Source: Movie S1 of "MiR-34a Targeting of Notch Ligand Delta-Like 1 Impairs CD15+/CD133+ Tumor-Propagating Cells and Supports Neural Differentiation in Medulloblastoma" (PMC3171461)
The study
The authors raise the level of miR-34a in medulloblastoma cells, a childhood tumour of the cerebellum, and test what this does to the cells and to Notch signalling, in culture and in mice.

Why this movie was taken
It follows live tumour spheres grown from medulloblastomas of Patch1+/- p53-/- mice and infected with an adenovirus carrying the miR-34a precursor (AdV-miR-34a). The spheres appear to have been left whole, not dissociated, before infection, so that their cells touch each other. Single panel, phase-contrast brightfield, 10x objective, no fluorescent marker shown; no control is shown in this file. The caption gives 72 h in total and 15 min between images, but the file has only 91 frames, so the real time per frame is unsure. The time from infection to the first frame is not given. No scale bar or clock. The paper does not say what the straight lines in the background are.

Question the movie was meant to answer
How do the spheres and their cells look and behave over time after infection with the miR-34a virus?

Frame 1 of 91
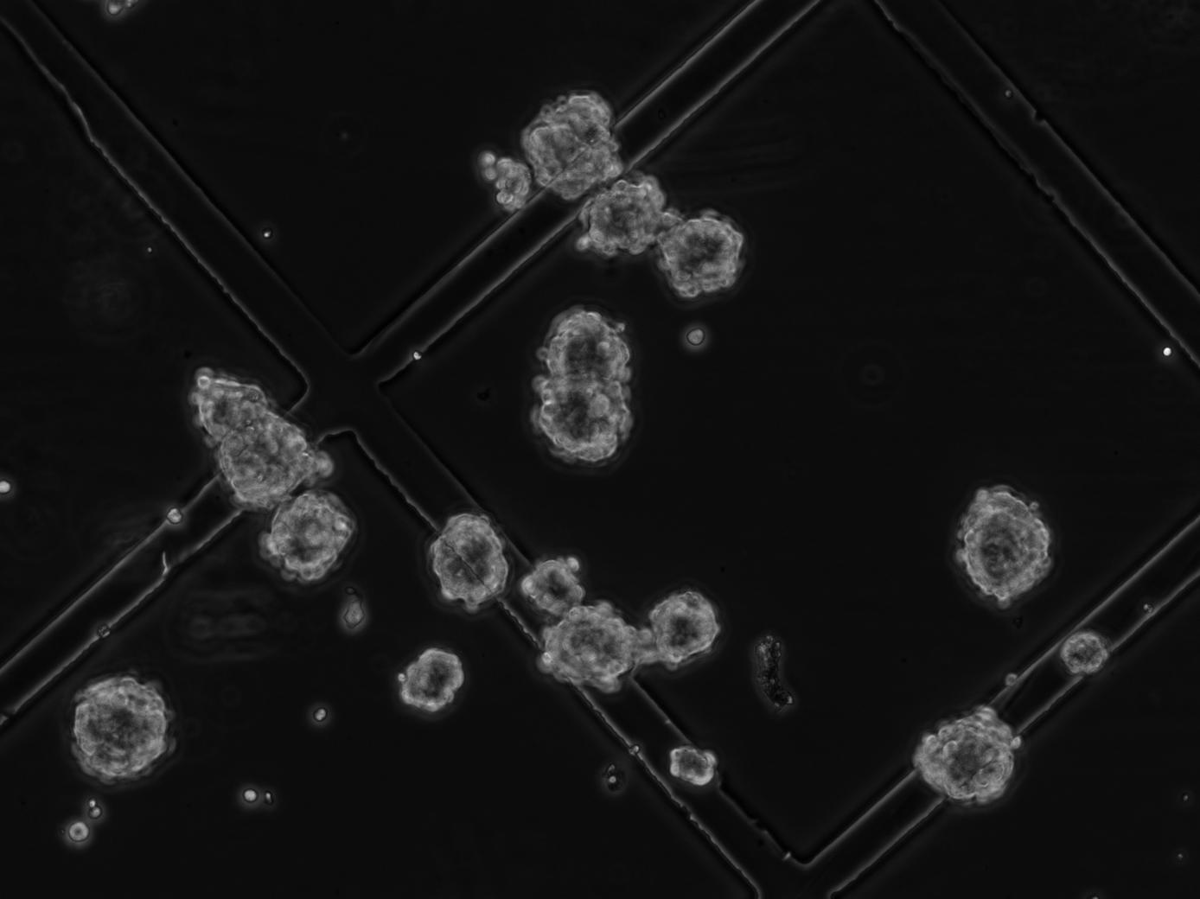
These spheres are clusters of mouse medulloblastoma cells that hold together by cell-cell adhesion and grow without needing to spread on the dish. With one Patch1 copy lost, the brake on Hedgehog signalling is weakened, and tumours of this kind are known to resemble cerebellar granule-neuron progenitors that keep dividing. Notch needs a ligand on one cell to touch a receptor on the next, so leaving the spheres whole preserves the contacts it works through. p53 normally switches on miR-34a; these cells lack p53, so the adenovirus supplies the precursor directly. In other cells miR-34a represses cell-cycle, survival and Notch-pathway transcripts, so the spheres could stop growing, die, differentiate or change adhesion. Virus probably reaches the outer cells first.

At this point the spheres look intact and cohesive: rounded, refractile cells are packed into compact balls with knobbly rims, and no processes or migrating cells extend onto the dish. Several spheres touch, and one figure-eight pair shares a broad junction, suggesting partial fusion. Only a few single cells and bits of debris lie between them, so there is no widespread disintegration yet. The darker centres cannot be read as dead cores, because phase contrast is unreliable through thick tissue.

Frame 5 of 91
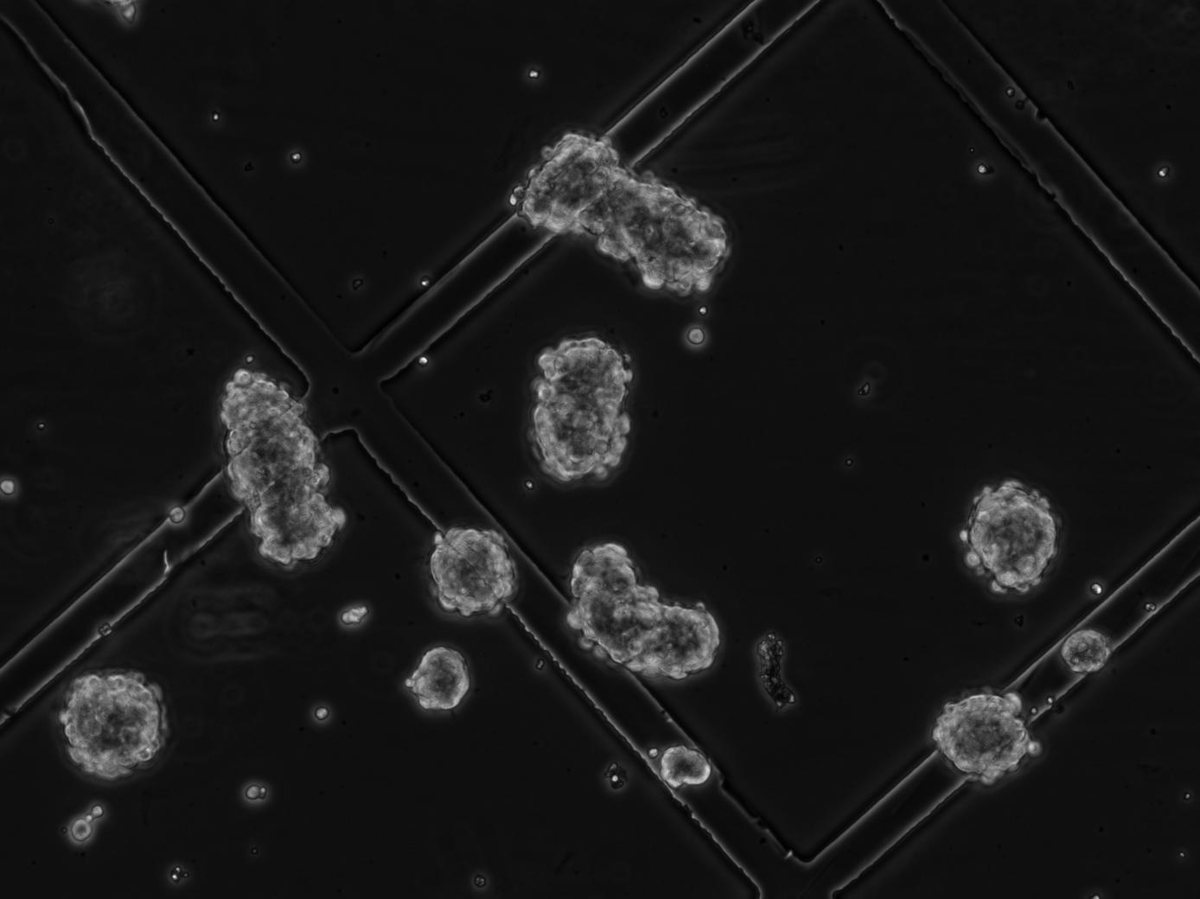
Touching spheres are fusing, so their cells are still alive, adhesive and able to change neighbours. The row of three spheres and its small satellite cluster have become one elongated body; the bent trio and the group to the left have merged likewise. The figure-eight pair supports the earlier reading of partial fusion: its waist fills in and it shortens slightly, as expected if cells rearrange rather than multiply. Contacts widen first, while rounding lags, so the products stay oblong or bent.

In other cell aggregates, adhesion (often through cadherins) and cortical tension drive this liquid-like merging, because it reduces exposed surface; the same probably applies here. At 15 min per frame, or about 48 min if 91 frames span 72 h, division could contribute little. Isolated spheres stay compact, with no outgrowth. A few more loose particles appear, but their origin is unclear. Without a control, the fusion cannot be credited to miR-34a.

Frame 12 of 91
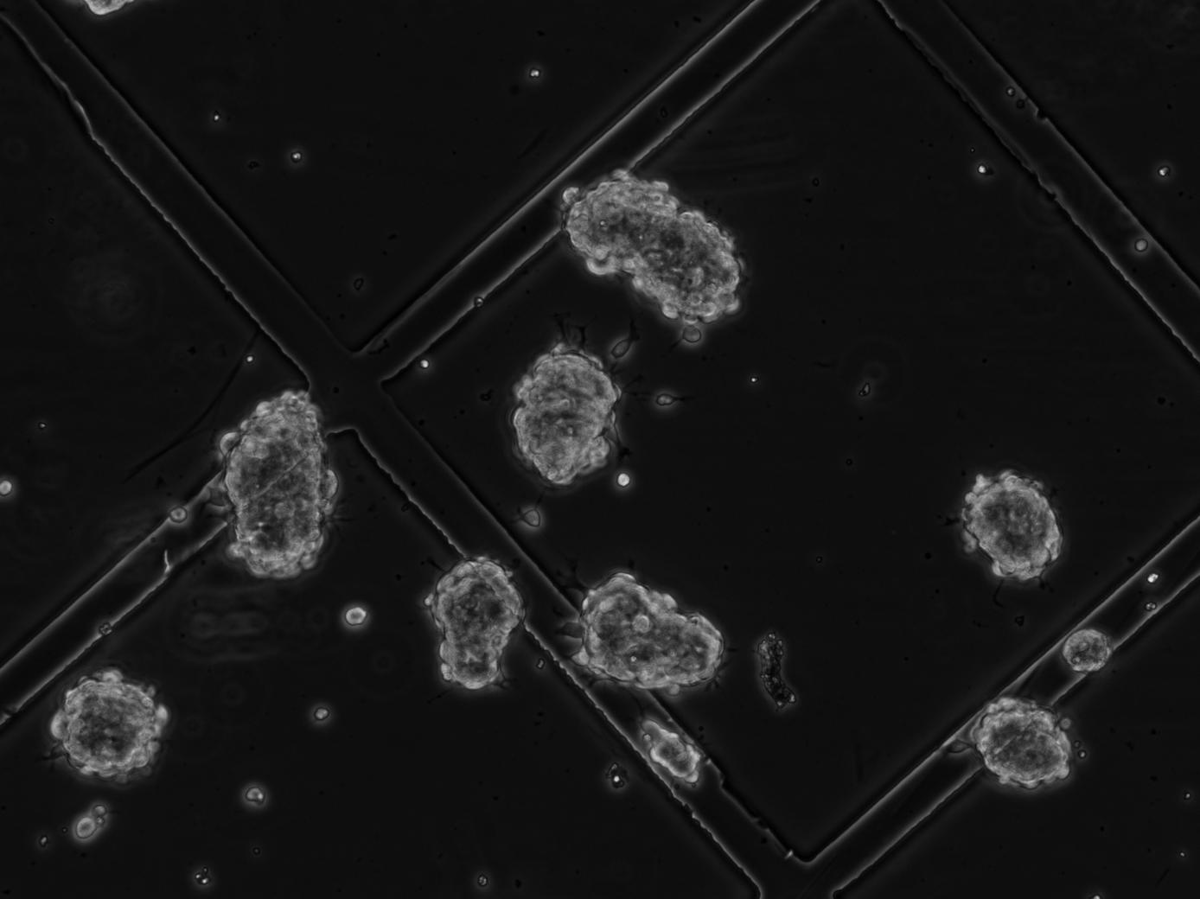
The spheres now start to engage the dish: cells at their rims send out thin processes while fusion continues. The first appear at frames 6-7 around the figure-eight pair, now a notched oval, and around the bent trio below it. By frame 8 one cell pushes out of the oval's side, process first, and lies free by frame 9; another leaves the trio's tip in the same two frames, then reaches toward the oval with a thin process. A third is free beside the oval by frame 11. By frame 12 short processes also fringe other spheres, including isolated ones, so fusion is not required.

The processes probably grow by actin and microtubule extension and grip the surface through integrins. Cerebellar granule-cell aggregates are known to extend neurites and release migrating cells on adhesive substrates. Early neuronal differentiation after Notch loss would fit, but so would simple attachment; shape alone cannot separate them without a control.

Meanwhile, a small sphere meets a larger neighbour by frame 9, and their neck broadens by frame 12. The elongated bodies keep shortening and smoothing, supporting adhesion-driven rounding. The spheres show no general breakup.

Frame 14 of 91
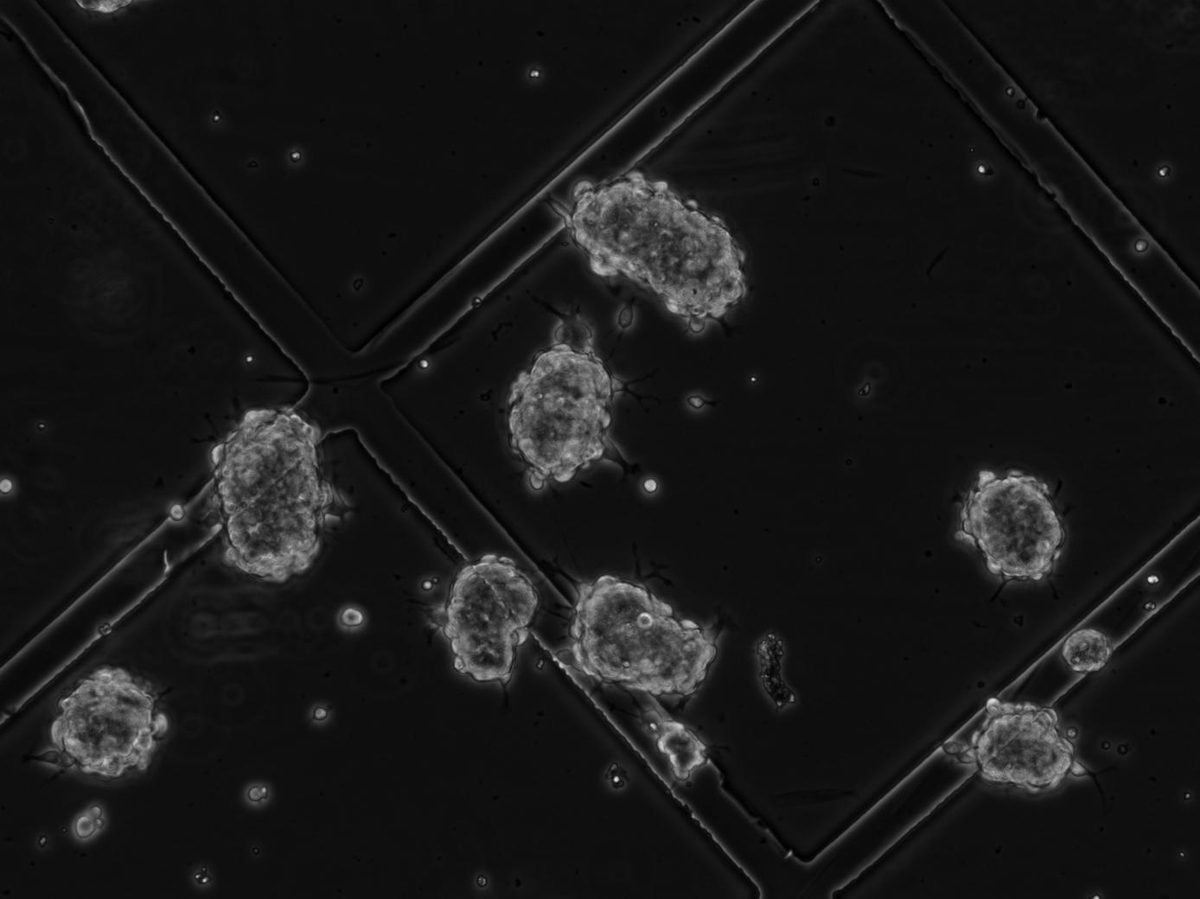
Rim cells are now actively gripping the dish, and single cells carry traffic between spheres. The cell that left the bent trio at frames 8-9 is tethered to the oval by a thin process at frame 13 and reaches its rim by frame 14, so it has crossed from one tumour sphere to another. Another cell crosses from the oval toward the elongated body above, while a third moves farther from the oval's side. These cells are alive and still adhesive: leaving one sphere does not stop them from binding the next. Probably actomyosin shortens such tethers while cell-cell adhesion competes with substrate grip.

Processes lengthen and branch around most spheres, including isolated ones, and a few flattened cells spread at the rims. The oval's branches resemble exploring growth cones, but this could still be ordinary attachment rather than neuronal differentiation.

The kidney-shaped sphere shifts toward its larger neighbour, narrowing the gap; traction through attached processes is a plausible cause. The upper elongated body's notch becomes shallower, so rounding continues alongside outgrowth.

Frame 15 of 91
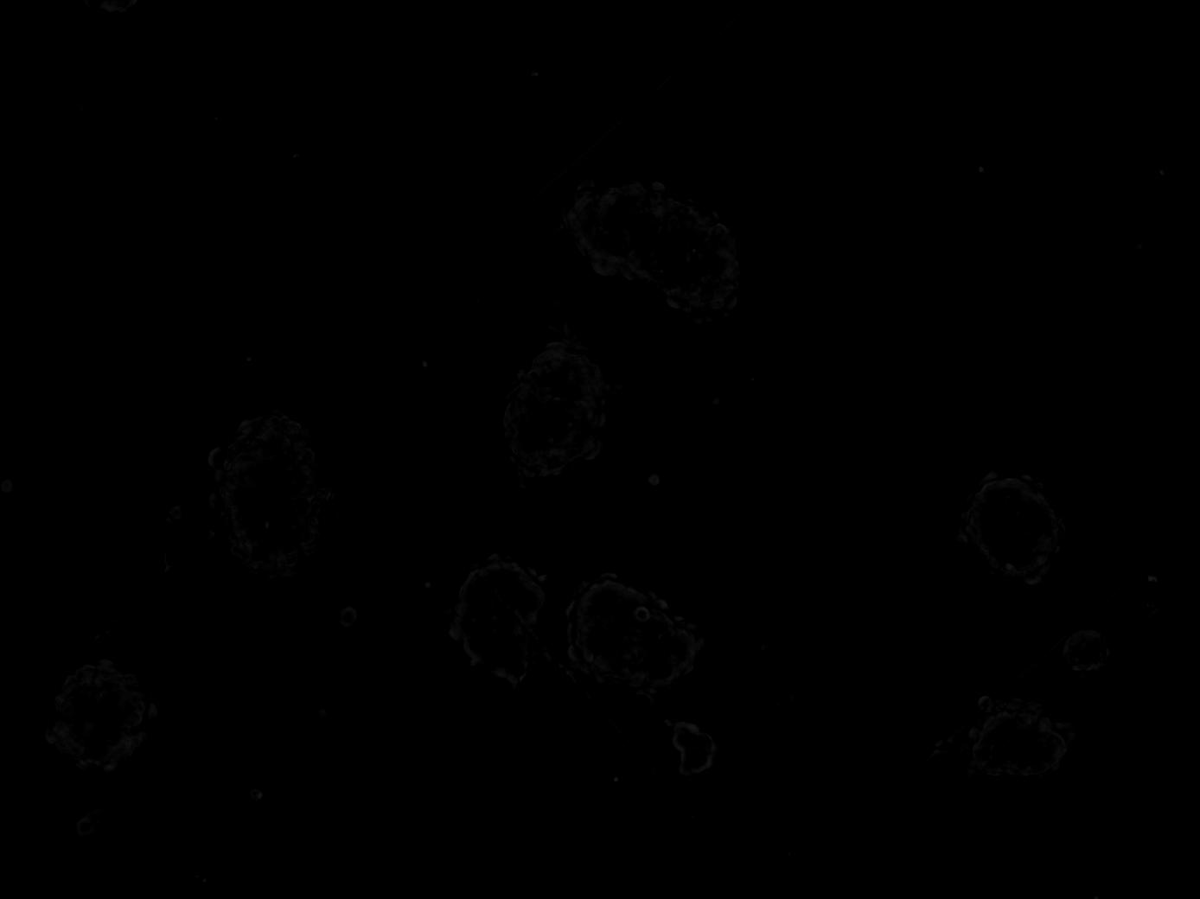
The spheres stay whole and cohesive over this interval, and their outer cells still form closed, knobbly rims around every body, isolated or fused. Illumination or exposure fell sharply in this frame, so the hollow-looking centres and missing processes are no evidence of core death or retraction: only the brightest rim cells still register. Cell signalling could not dim cells, loose particles and background together in one step.

The one change that can be followed is between the kidney-shaped sphere and its larger neighbour, whose facing rims look slightly closer. This continues the earlier approach and fits pulling through attached processes, though faint outlines make the size of the step uncertain. If the rims touch, adhesion could start another fusion. Whether single cells migrated or rejoined a rim cannot be judged here, and nothing in this frame bears on differentiation or on miR-34a.

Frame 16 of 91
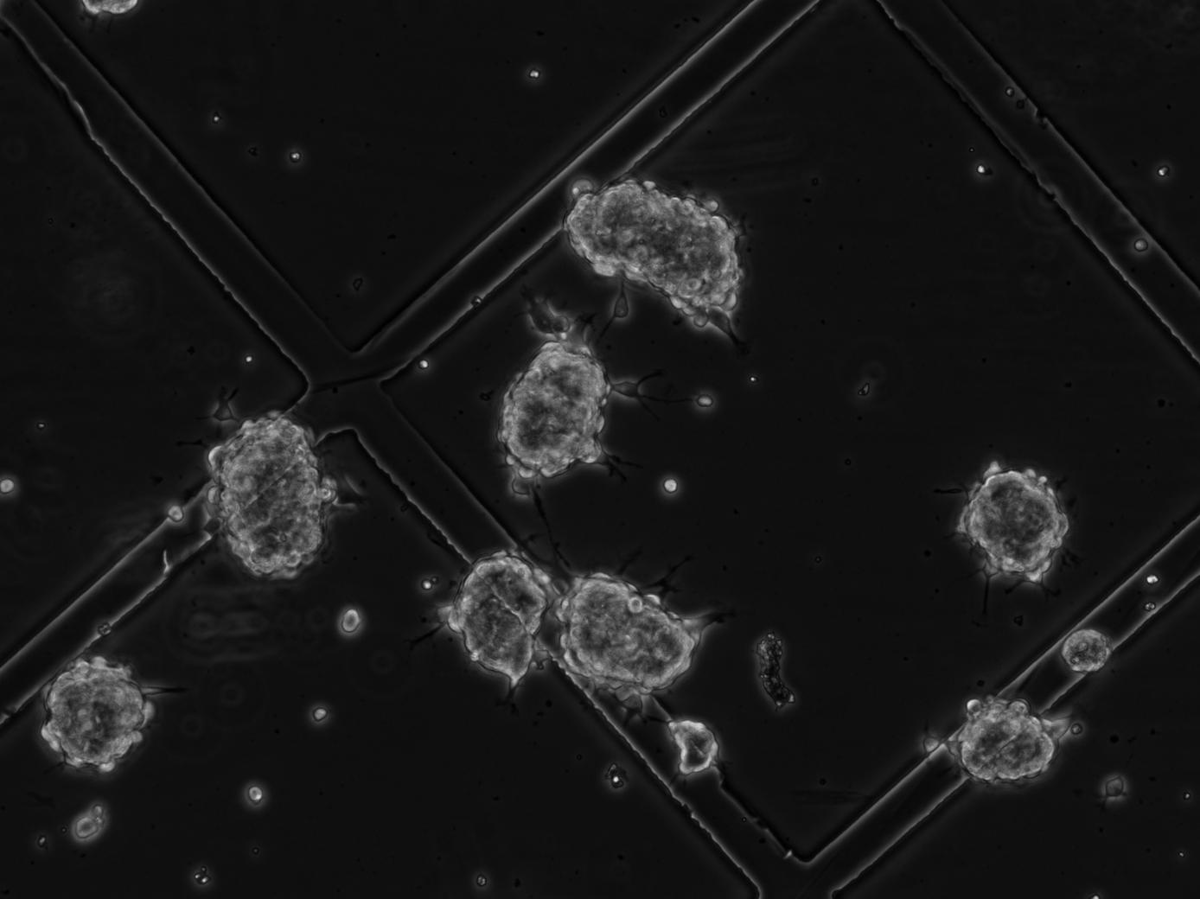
The tumour spheres are bridging to one another through outer cells that hold both a sphere and the dish. With normal illumination back, processes persist around most spheres, so the previous frame's bare rims were not retraction. The interiors are textured rather than hollow, though phase contrast cannot establish that their cores are alive.

The cell seen earlier crossing from the notched oval now meets the upper elongated body by a thin stalk, with finer processes pointing back. Another cell anchors at the oval's side and fans out long branches, while a slender process from its lower end reaches almost to the large sphere below. Such links probably carry actomyosin tension, and could let Notch ligands and receptors meet between spheres.

Cells or processes now occupy the narrow gap between the kidney-shaped sphere and its neighbour, but the two have not fused. The branching still fits either early neuronal differentiation or simple attachment.

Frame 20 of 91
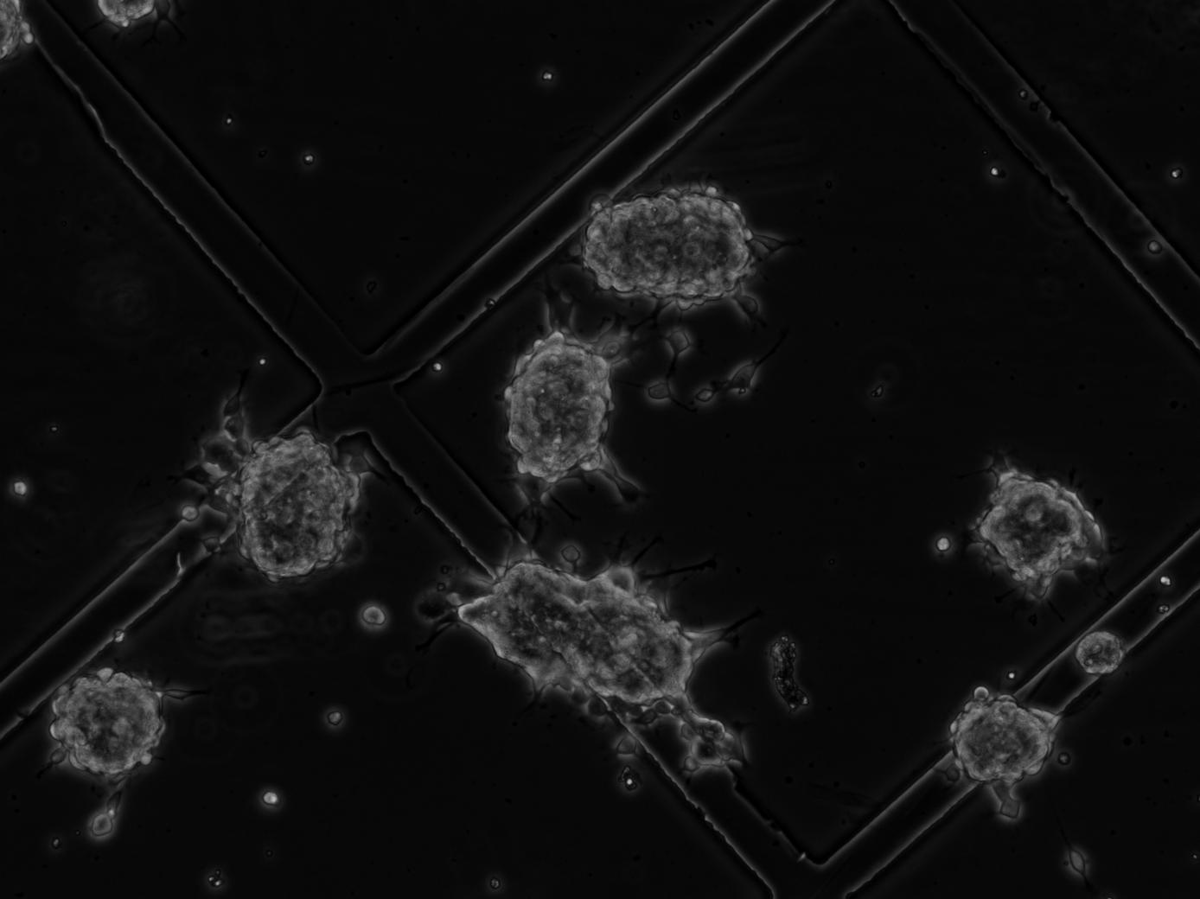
The narrow gap closes into a true fusion, while adhesion to the dish begins to compete with rounding. The kidney-shaped sphere first loses its notch, then its rim presses against the larger neighbour, and by frame 20 the cleft is a shallow dent. Cells already in the gap probably pulled the rims together and let adhesion spread. Unlike earlier fusions, this body keeps a pointed end where process-bearing cells anchor it, suggesting that traction opposes surface tension. The small satellite below opens into a strand of spread cells joined to it.

Single cells keep travelling between bodies. The slender process from the oval's lower end is followed by its cell body, which lies free by frame 19; a cell at the fused rim in frame 20 is probably the same one. It may even be the cell that crossed to this part of the oval's rim by frame 14, now returning to the body it came from. Process first, soma second resembles granule-neuron migration, but is not proof of differentiation. The oval's side cell also detaches, and several cells spread beside the fused body on the left. Most spheres remain cohesive, so this is dispersal from rims rather than disintegration.

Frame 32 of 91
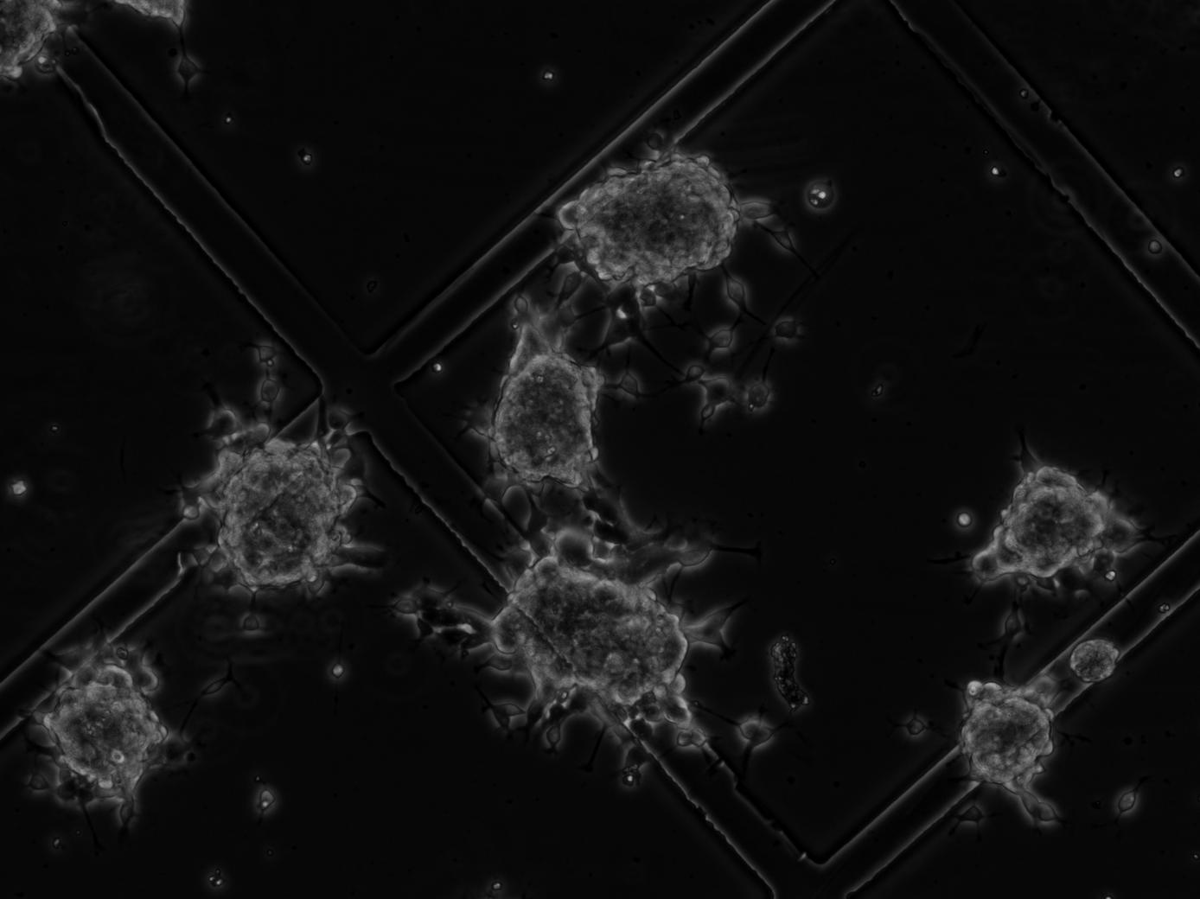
The spheres now run two programs at once: their cores stay cohesive while their outer cells leave in greater numbers and link up on the dish. At the oval's upper pole, thin tethers reaching toward the upper body thicken by frame 26, and by frame 30 several cells stream out as a tapering neck. Below it, long processes reach the large fused body first, then spread cells fill the gap. These bridges do not draw the bodies together, so traction probably drives cell migration more than sphere movement here.

The fused body loses its dent and pointed end and shortens, so the opposition to rounding noted earlier was temporary. Its satellite strand scatters into separate cells. The right-hand sphere is now drawn into corners where cells anchor.

Free cells below the upper body share long processes in a loose network, resembling migrating granule neurons, though morphology cannot prove differentiation or reduced Notch signalling. One tiny sphere still lacks obvious outgrowth, so attachment is uneven. A few bright rounded cells could be dividing, dying or detached.

